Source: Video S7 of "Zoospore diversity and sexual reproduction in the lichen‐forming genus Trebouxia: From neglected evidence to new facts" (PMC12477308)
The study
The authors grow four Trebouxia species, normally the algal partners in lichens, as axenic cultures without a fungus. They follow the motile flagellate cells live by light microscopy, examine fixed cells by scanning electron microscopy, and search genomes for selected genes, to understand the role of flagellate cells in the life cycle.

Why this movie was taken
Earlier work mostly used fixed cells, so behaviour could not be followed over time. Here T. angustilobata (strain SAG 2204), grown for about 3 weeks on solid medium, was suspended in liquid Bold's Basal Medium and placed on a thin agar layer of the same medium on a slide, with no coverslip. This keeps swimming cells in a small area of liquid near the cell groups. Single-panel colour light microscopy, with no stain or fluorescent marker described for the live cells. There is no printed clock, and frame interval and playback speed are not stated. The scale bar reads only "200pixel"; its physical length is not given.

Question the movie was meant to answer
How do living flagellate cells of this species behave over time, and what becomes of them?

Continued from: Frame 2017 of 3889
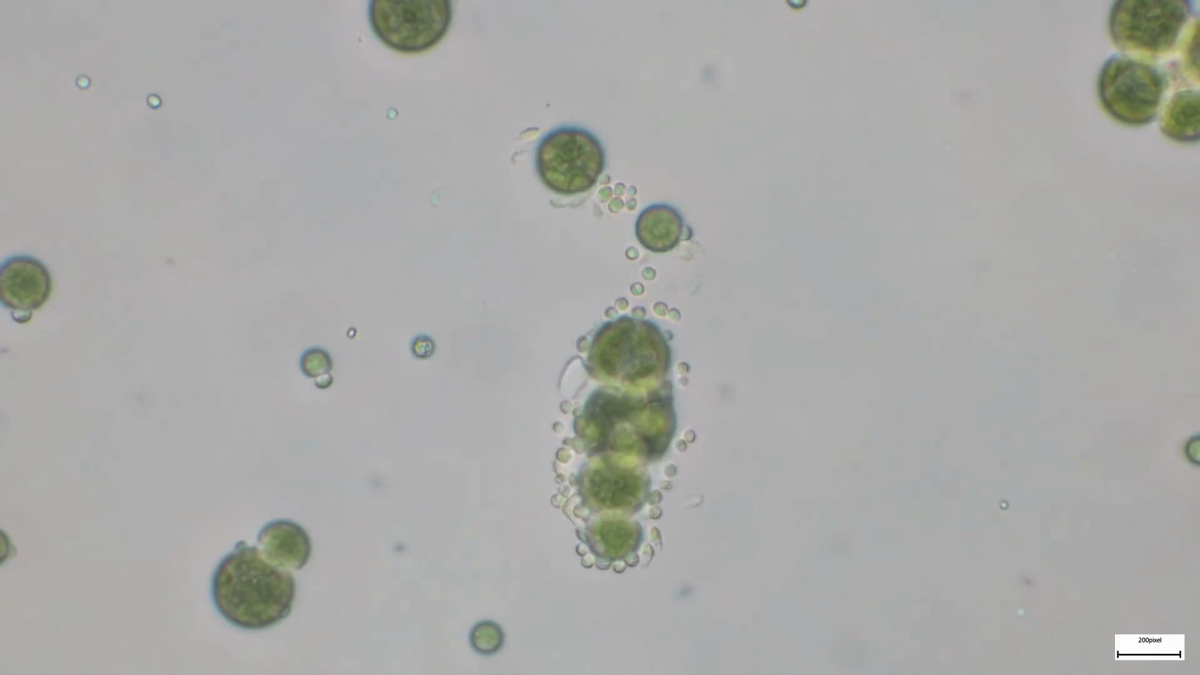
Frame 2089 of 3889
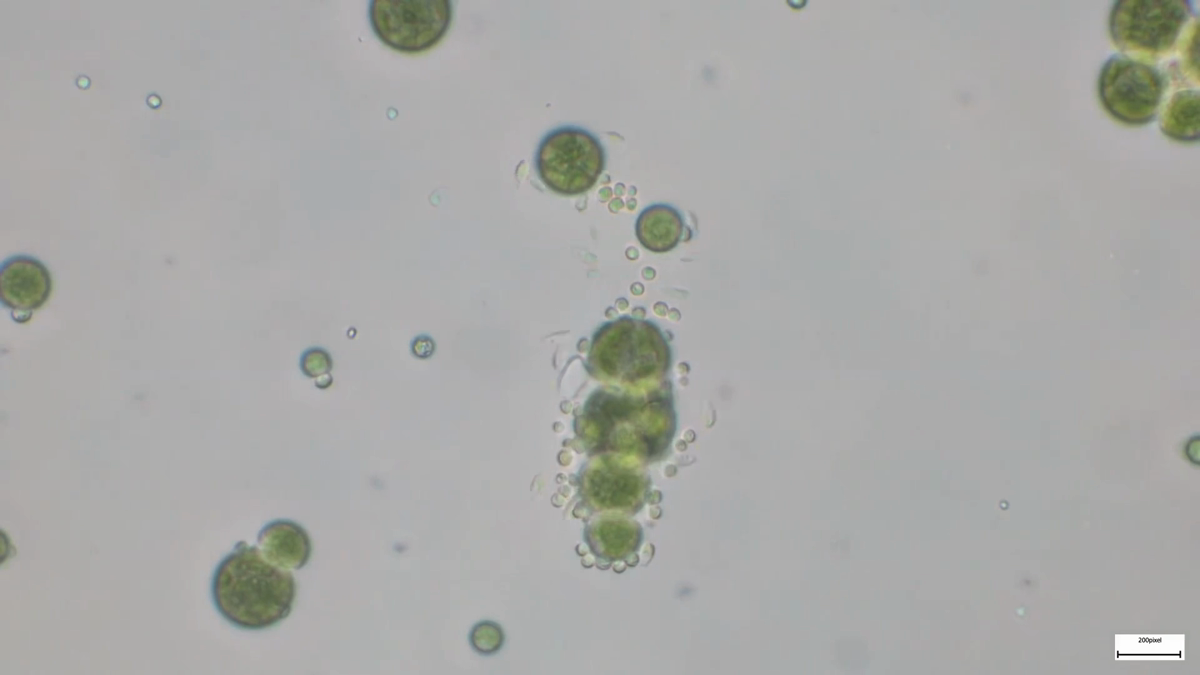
The flagellates are moving along the stack's flanks, and two inferred paths run from its lower cells toward the single cells. On the flank bearing the putative empty wall, slender bodies appear first beside the lower cells, then beside the partitioned cell, and finally next to the empty wall and the top cell. On the opposite flank, one bent body, probably the same swimmer, advances from the third cell to beside the partitioned cell. Others stay beside the lower stack or circulate around both single cells, and faint bodies turn up in the gap, so this is not clearly a shared flow or a light-directed migration. Swimmers following the margin of the liquid film would explain it more simply.

The long body in the cleft between the two lowest cells has turned rather than left: its pale tip swings outward and more of it slips behind the resting cell it curves around. The formerly two-pronged body holds its place on the lowest cell's opposite side, its pale end now nearly undivided but the whole still elongated. These two remain while the others roam, which argues for a different state, probably pairing or settlement, over a chance pause. The round cells and partitioned cell are unchanged.

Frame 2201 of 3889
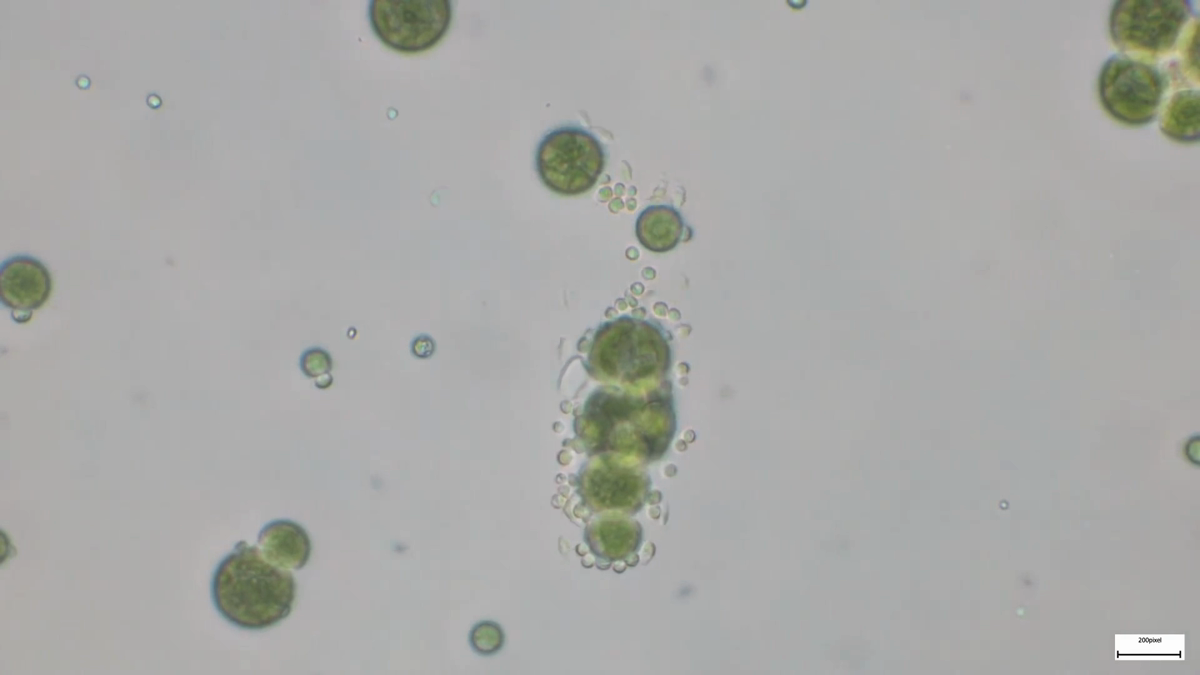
The flagellates are still swimming, and their traffic has shifted to the two single cells. Slender bodies leave the outer side of the larger one, turn up beneath it, then between the two cells beside the six-cell cluster, and finally on the upper side of the smaller one. If these are the same swimmers, they pass resting cells without stopping, which argues against contact alone triggering settlement. Near the empty wall, one body ranges clear of the stack and later lies close to it again, as expected if the liquid film extends somewhat beyond the cells.

At the base of the stack, the long body in the cleft swings one tapered end outward, then curls back around the same resting cell, still in one piece. On the lowest cell's other side, the once two-pronged body stays put with its pale end closing over, a slow change that the free swimmers do not show.

Where the chain meets the stack, an extra small body appears late among the round cells, and another lies at the top cell's shoulder. Both could be settling or merely pausing or seen end-on; neither is followed through rounding up. The six-cell cluster is unchanged, and the partitioned cell stays closed.

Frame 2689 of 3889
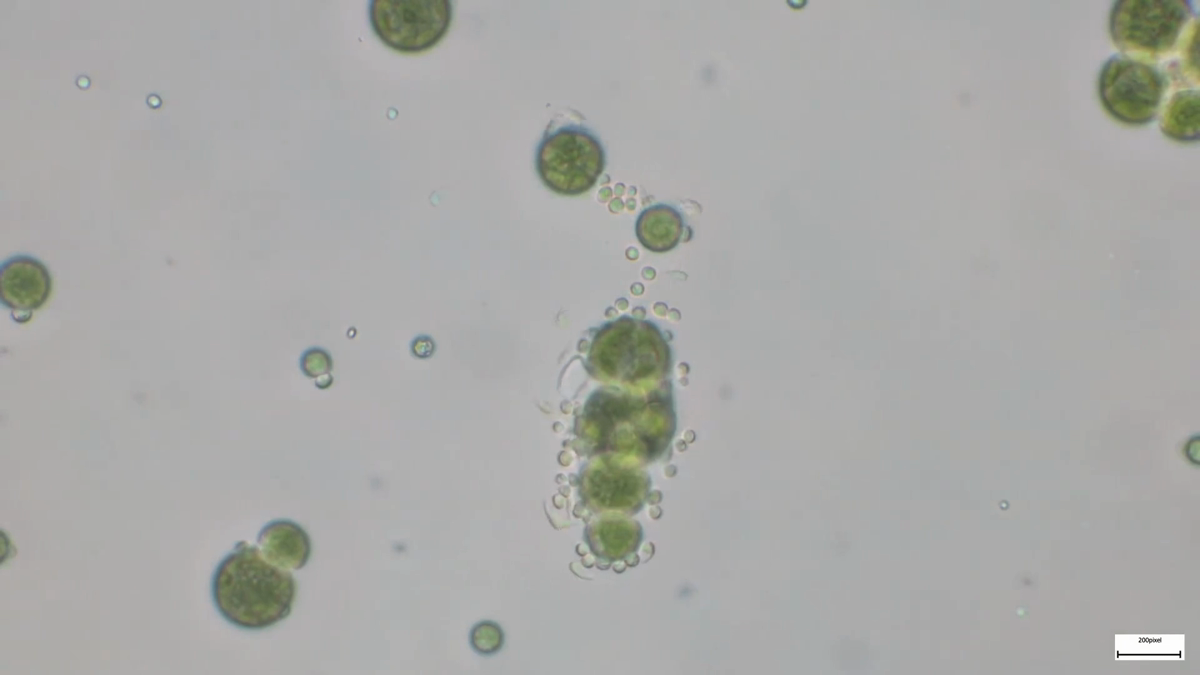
The body at the lowest stack cell is rounding up. Its pale end, once forked, has closed into a smooth outline, and the whole has shortened from a pronged, elongated shape to a compact oval without leaving its place. This is a flagellate, or more probably a fused pair, changing into a resting form. Neither a wall nor the number of contributing cells can be seen.

The long body leaves its cleft between the two lowest cells, and a slender one later sticks out from the same place. Near the end, a V-shaped body about two swimmers long stands off the lower stack flank, its two pale arms meeting at a pigmented bend. Two swimmers merely close together could look alike, but the unbroken outline at the bend favours a joined pair, probably the same long body unfolded.

The other flagellates spread around the smaller single cell and beyond the empty wall, then finish over the larger single cell. Both small bodies among the chain and at the top cell's shoulder are missing at the end, so they were probably swimmers pausing or seen end-on; a briefly round outline alone does not show settlement. The six-cell cluster is unchanged, and the partitioned cell stays closed.

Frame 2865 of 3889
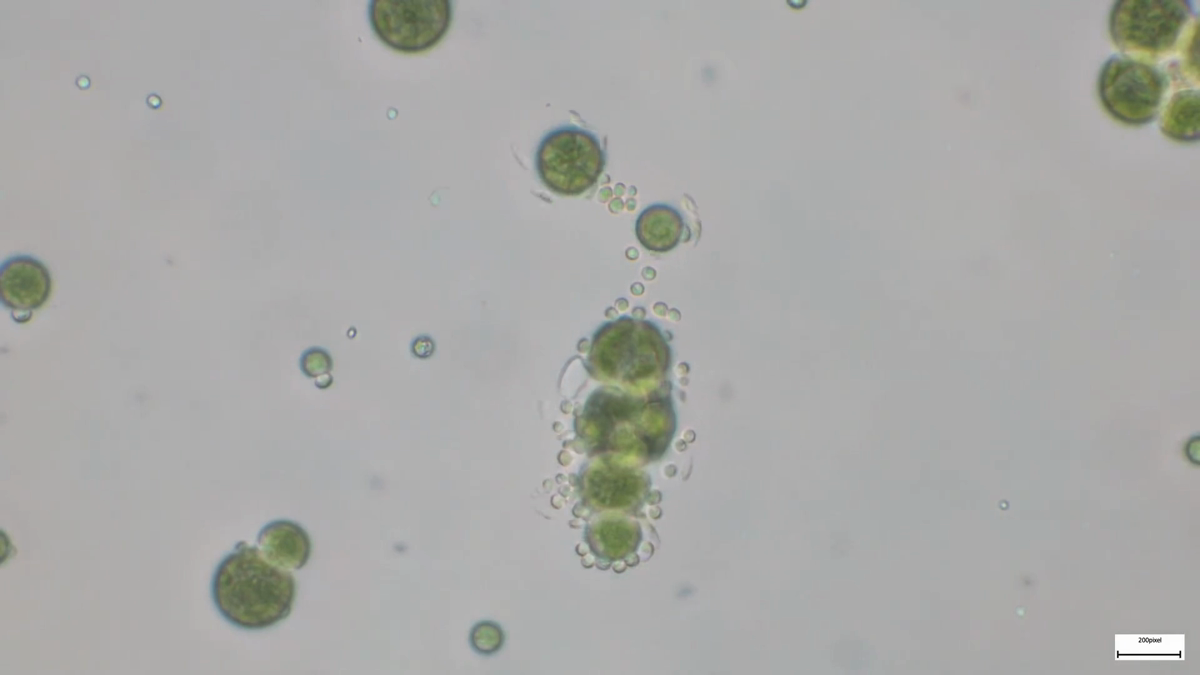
The V-shaped body on the lower stack flank travels as one unit, which favours a joined pair over a chance encounter. It moves up the flank, folds around the small resting cells beside the third stack cell with one pale arm on each side and the pigment at the bend, and holds together until it slips from view among them. Two independent swimmers would not be expected to keep the same contact while moving and turning. Companion recordings of this species are described as showing gametes fusing from their posterior ends, and this shape fits that, although flagella are unresolved and the pair's later path is lost.

The compact body at the lowest cell keeps its place and continues to shorten, its outline smooth and oval with the chloroplast toward one end.

The other flagellates are still swimming. Slender bodies cross the gap early, then crowd the outer side of the smaller cell, and by the end several surround the larger one. Beside the smaller cell, two curved bodies finish nearly parallel to its surface but a short distance off it, as swimmers following the rim of liquid around the cell might do. The six-cell cluster gains no member, and the partitioned cell stays closed.

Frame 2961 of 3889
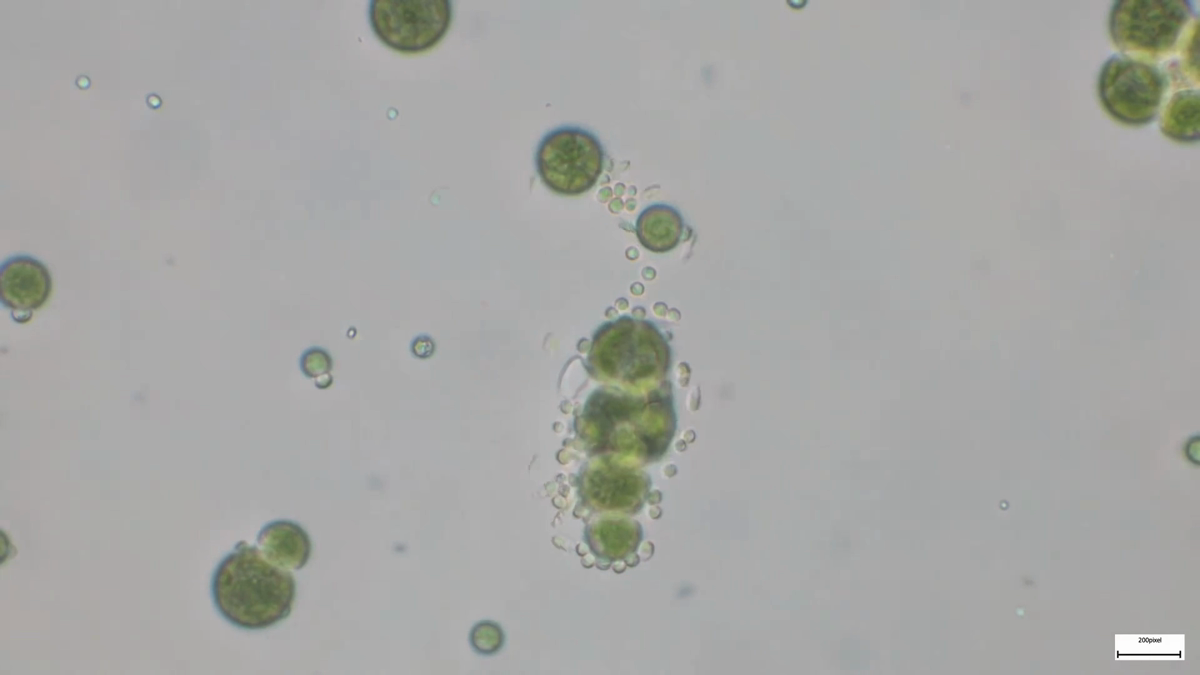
The flagellates are still swimming, and several seem to have moved around the larger single cell and into the space between it and the smaller one. Slender bodies lie along its outer side at first, then over its upper margin, and finally beside the six-cell cluster and the smaller cell, with only one faint body left on the outer side. If these are the same swimmers, they followed the cell's contour at a short distance, as expected if a liquid rim guides them, though individual identity is inferred.

A long body is again wedged in the cleft between the two lowest stack cells, its pale tip pointing outward while single swimmers pass it. Its length and place suggest the double body seen on this flank before, but the link is broken by the moments when it was hidden. The body at the lowest cell's other side is now a short, smooth oval, still in place and still rounding.

On the stack flank opposite the empty wall, one swimmer ranges clear of the top cell and later ones lie close in. One finishes against the small resting cells there, making a larger oval outline; overlap explains this as well as contact would. The six-cell cluster is unchanged, and the partitioned cell stays closed.

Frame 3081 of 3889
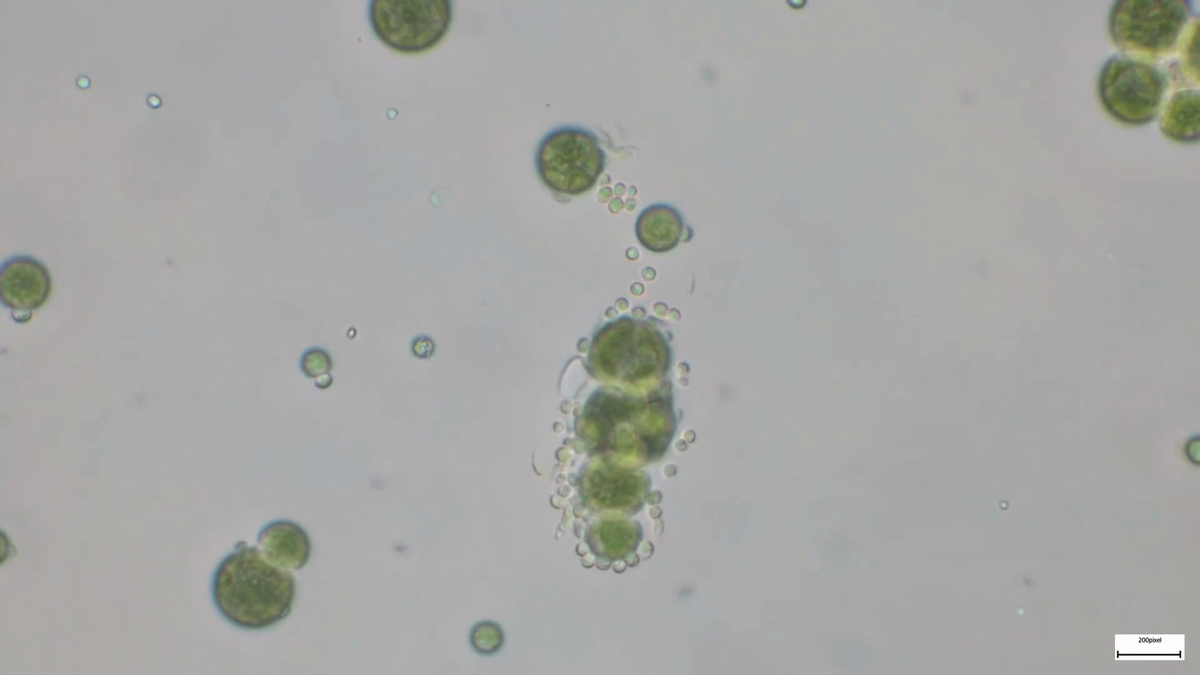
The long body between the two lowest stack cells stays through the interval, swinging one pale tip in and out beside the lowest cell while shorter, single swimmers arrive and leave. Towards the end more of it emerges, and a second arm shows behind the pigmented middle, which again fits two cells joined end to end. On the other side of the lowest cell, the compact body has kept shortening and is now close to round, with no pale prong left.

The other flagellates are still swimming. On the stack flank opposite the empty wall, last time's larger oval outline is gone and the small resting cells beneath it remain, so a swimmer had probably just overlapped or touched them before leaving.

Swimmers also leave the smaller single cell. Several finish beside the larger one, and another lies against its underside. Faint bodies twice appear in the open space between the larger cell and the stack, and one finishes between the smaller cell and the stack, touching neither. Flagellates therefore seem to cut across the liquid as well as follow cell contours, so a guiding rim explains only part of their movement. The six-cell cluster is unchanged, and the partitioned cell stays closed.

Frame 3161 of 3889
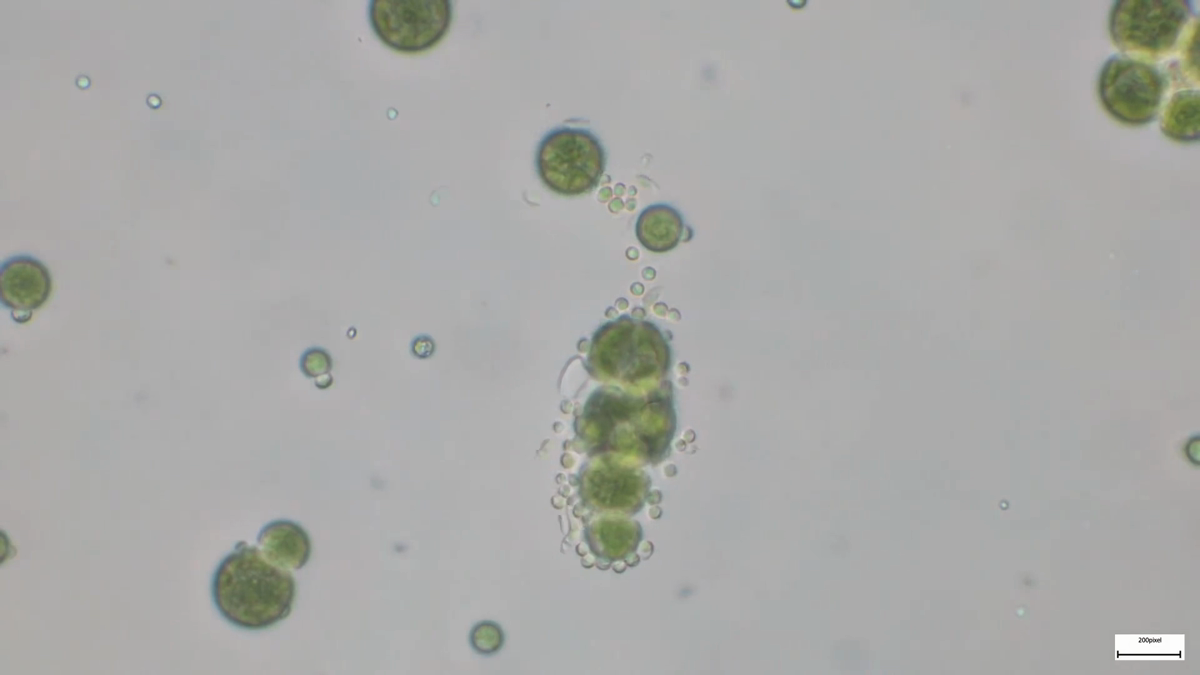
The flagellates are still swimming, and one inferred path now links open liquid to a cell surface. A slender body lying free between the smaller single cell and the stack is followed by one beside the top stack cell, then by one pressed along that cell's shoulder, which is vacant soon after. If this is one swimmer, it crossed open liquid, touched a large cell and left, so contact alone did not hold it.

Around the larger single cell, bodies leave the underside, appear on its far flank, and finish off its lower side, above it and beside the six-cell cluster, oriented in different directions. That argues against a common current carrying them.

The two exceptional bodies at the lowest cell continue their separate courses. The long one slides down out of the cleft, one thin arm still trailing between the resting cells and its other pale tip pointing outward. The compact one is nearly round, so its change from a forked, elongated shape is close to complete. Beside the partitioned cell, a small extra body finishes next to the resting cells and is probably a swimmer pausing or seen end-on. The cluster keeps its six cells, and no release is visible.

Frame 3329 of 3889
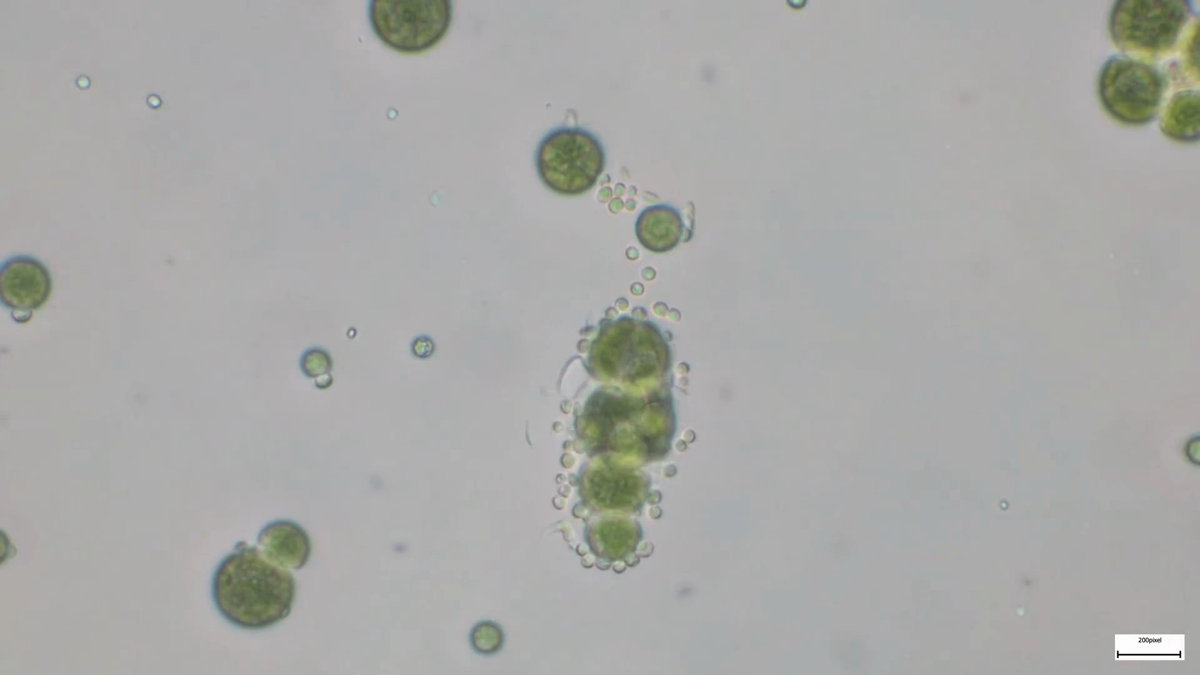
The compact body at the lowest stack cell completes its rounding. Its outline becomes circular, slightly larger than the resting cells beside it, and its chloroplast gathers into one compact mass within a clear margin. A fused pair becoming a zygote would explain both the forked start and the larger size; a single settled flagellate remains possible, and a wall is not resolved.

On the lowest cell's other side, the long body swings out of the cleft and opens into a V: two pale, tapered arms meet at a pigmented bend close to the cell. It pivots there as one piece for the rest of the interval. This is the clearest view yet of what is probably a gamete pair joined at the rear ends.

The other flagellates are still swimming. The small extra body beside the partitioned cell has gone while its resting neighbours remain, so it was probably a pausing swimmer. Slender bodies cross the gap, gather briefly around the top cell's shoulder and the empty wall, and by the end one lies along the smaller single cell. A body clear of the partitioned cell ends as a very thin, curved line while others look broader, perhaps edge-on and face-on views of flattened cells, although focus could contribute. The six-cell cluster persists, and the partitioned cell stays closed.

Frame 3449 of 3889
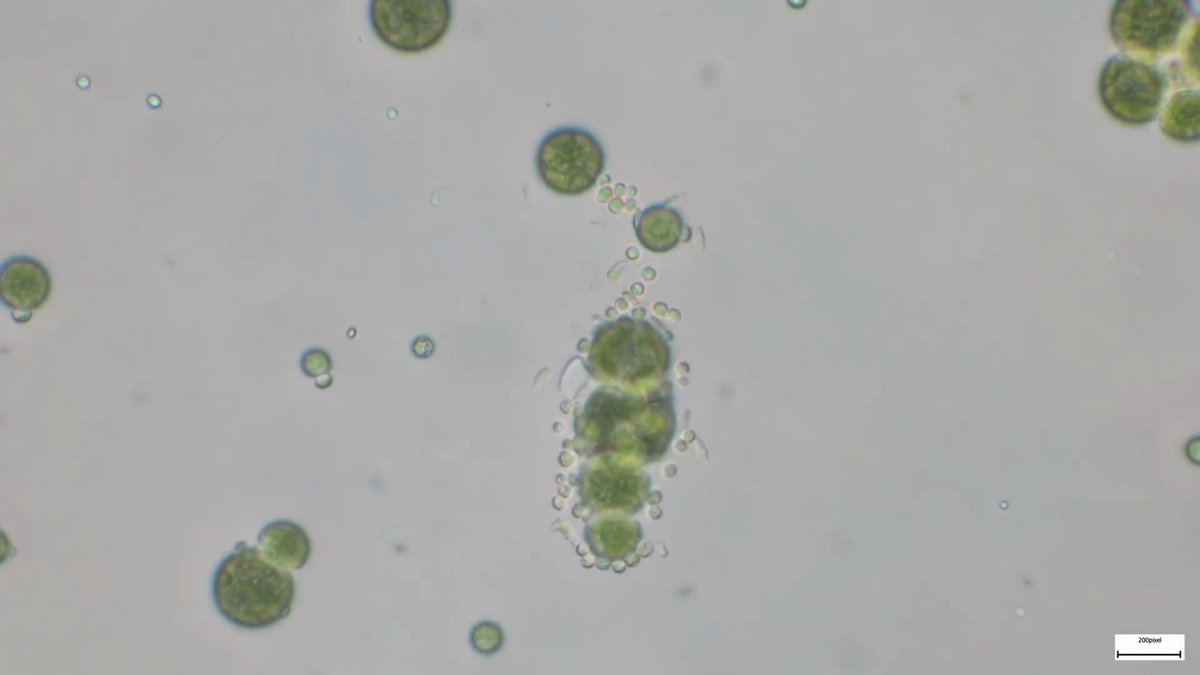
The flagellates are still swimming, and their activity shifts from the larger single cell toward the gap above the stack. Slender bodies lie over that cell's upper side, then one presses along its underside and leaves; by the end its margin is nearly clear. Meanwhile several cross the gap, gather briefly over the top stack cell's shoulder and spread again, finishing around the smaller single cell, beyond the empty wall and beside the partitioned cell.

Beside the lowest stack cell, the V-shaped double body stays and pivots as one unit, its two pale arms opening and closing around the pigmented bend. It has kept this form through many turns while free swimmers came and went, so chance overlap is no longer a good explanation. The rounded cell on the other side does not move or change shape, even when a swimmer comes up against it, as expected of a settled cell.

The very thin, curved body beside the stack appears slightly farther down the flank soon after, then is gone, which supports a swimmer rather than debris. Swimmers pass among the chain's round cells without displacing or visibly joining them. The six-cell cluster persists, and the partitioned cell stays closed.

